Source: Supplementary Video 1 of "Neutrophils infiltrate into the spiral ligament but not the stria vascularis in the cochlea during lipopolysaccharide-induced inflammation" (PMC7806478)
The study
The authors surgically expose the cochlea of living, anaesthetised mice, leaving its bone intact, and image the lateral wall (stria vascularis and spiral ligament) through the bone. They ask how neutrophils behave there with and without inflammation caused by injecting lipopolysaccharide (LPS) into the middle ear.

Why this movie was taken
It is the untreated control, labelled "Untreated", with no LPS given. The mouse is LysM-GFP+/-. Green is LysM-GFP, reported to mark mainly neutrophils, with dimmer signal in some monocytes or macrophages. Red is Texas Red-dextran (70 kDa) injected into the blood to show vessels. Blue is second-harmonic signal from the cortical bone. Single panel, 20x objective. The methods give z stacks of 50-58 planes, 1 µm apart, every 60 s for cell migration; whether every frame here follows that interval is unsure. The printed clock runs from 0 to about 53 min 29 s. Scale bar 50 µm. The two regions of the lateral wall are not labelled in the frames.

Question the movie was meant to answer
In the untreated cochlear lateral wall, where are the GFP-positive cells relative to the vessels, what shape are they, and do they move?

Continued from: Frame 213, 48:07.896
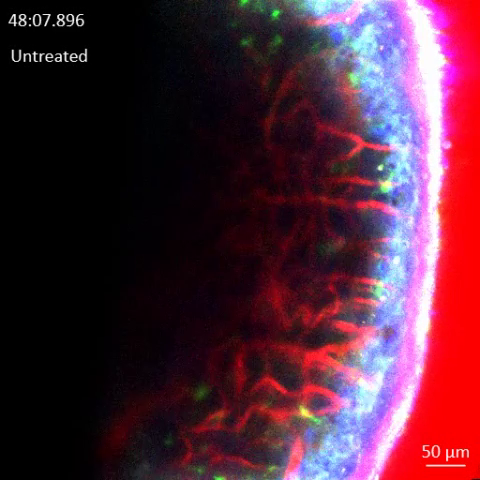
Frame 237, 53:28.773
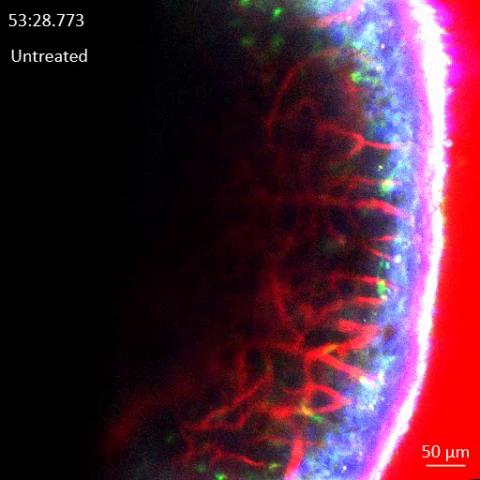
The untreated wall ends as it began, with anchored LysM-GFP cells beside vessels and brief signals in the capillaries. The junction cell keeps its place and arm, at the site it had at 0:00, far too long for passage in flow; whether it is a macrophage or an adherent neutrophil stays open.

The diffuse deep body is gone by 49:12, when GFP overlaps a fine capillary inward of the hairpin for one stack. A compact body about 15 µm across appears in the fine mesh above the large fork at 51:20 and is gone a minute later, when GFP overlaps the fork's upper branch. That overlap grows from about 11 µm to 20 µm long and remains at 53:28 with dextran around it, so a leukocyte may have paused there. The two sites are about 75 µm apart, so nothing shows this is the same cell.

GFP also becomes clearer from the hairpin cluster toward the short vessels, but the bone signal recedes and capillaries reconnect differently, favouring a new slice over recruitment. No cell is seen migrating through the wall, and dextran shows no obvious leak there.

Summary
The lateral wall's capillaries support the stria's ion pumping and, from other work, are lined by a tight barrier with perivascular macrophages (PMC8850293). Here dextran stayed within bounded vessels from 0 to 53:28, with no obvious leak into the wall. Dextran outside the bone rose, fell and refilled separately, probably from surgical leakage and fluid exchange.

Most LysM-GFP cells were anchored. Once the drift of the field, about 30 µm in all, is allowed for, the clearest lasting cells typically stay within 1-2 µm of their site, the limit of the measurement. The body at the junction below the large fork is one cell, or small group, present from 0:00 to 53:28, its arm visible from 8:33. Cells at the bone margin came into view by 8:33, when the bone became less saturated, and kept their sites. Much of their shape change followed the optical slice: at 27:48 the vessel pattern returns toward that of 10:41, and the body on the parallel vessel becomes compact again as it was then.

Brief GFP signals came and went on vessels, including streaks at 10:41 (about 45 µm) and 25:40 (about 30 µm) and a compact body at 31:01–32:05. These suggest leukocytes passing or pausing in blood.

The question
The movie answers partly. Location: most GFP-positive cells lie beside or overlapping vessels, especially near the bone, with compact cells at both ends; the images cannot separate lumen from perivascular space. Shape: compact, rounded bodies about 10-15 µm across, plus irregular or lobed ones, some with a thin arm (8:33, 42:47). Movement: no cell visibly migrates through the wall over 53 min, and this is the clearest result. The paper's ear two days after LPS gives a comparison: at a similar stack interval, a tracked cell covers roughly 90 µm in 21 min, motion that would stand out here. Brief intravascular signals probably reflect circulating cells, but stacks about 64 s apart and a drifting plane prevent tracking. GFP alone does not separate neutrophils from macrophages.

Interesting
1. GFP repeatedly overlaps the large fork (9:37–11:45, 17:06, 24:36, 26:44–28:52, 52:24–53:28), the fourth time for three stacks in a row. Leukocytes may slow or pause at this branch point. Confidence is moderate for repeated presence, low for the cause, because many vessels were sampled only once a minute. Fast line scans with intravenous anti-Ly6G would measure transit and pausing.

2. Lasting GFP cells sit on vessel ends at the bone margin, some lobed or with an arm. They could be perivascular macrophages guarding entry points of the wall's circulation, or adherent neutrophils. Resting strial macrophages are described as ramified, with long branching processes on a small body (PMC8850293); these cells are mostly compact, which fits other macrophages, such as those of the ligament, or neutrophils better. Their persistence is fairly certain, their identity is not. Ly6G, F4/80 or CX3CR1 labelling, and neutrophil depletion, would decide.

3. Small GFP bodies appear briefly in or near the deep fine mesh (31:01, 42:47, 51:20), and one spot is occupied, to within about 2 µm, at 31:01, 34:13 and 43:51. Leukocytes may lodge repeatedly in the same narrow capillary stretch without lasting blockage; adhering leukocytes stall brain capillaries, more often in disease (PMC8754422). Confidence is low, since a resident cell could enter and leave the slice. Drift-corrected volumes, taken every few seconds with labelled red cells, would test arrest and local flow.

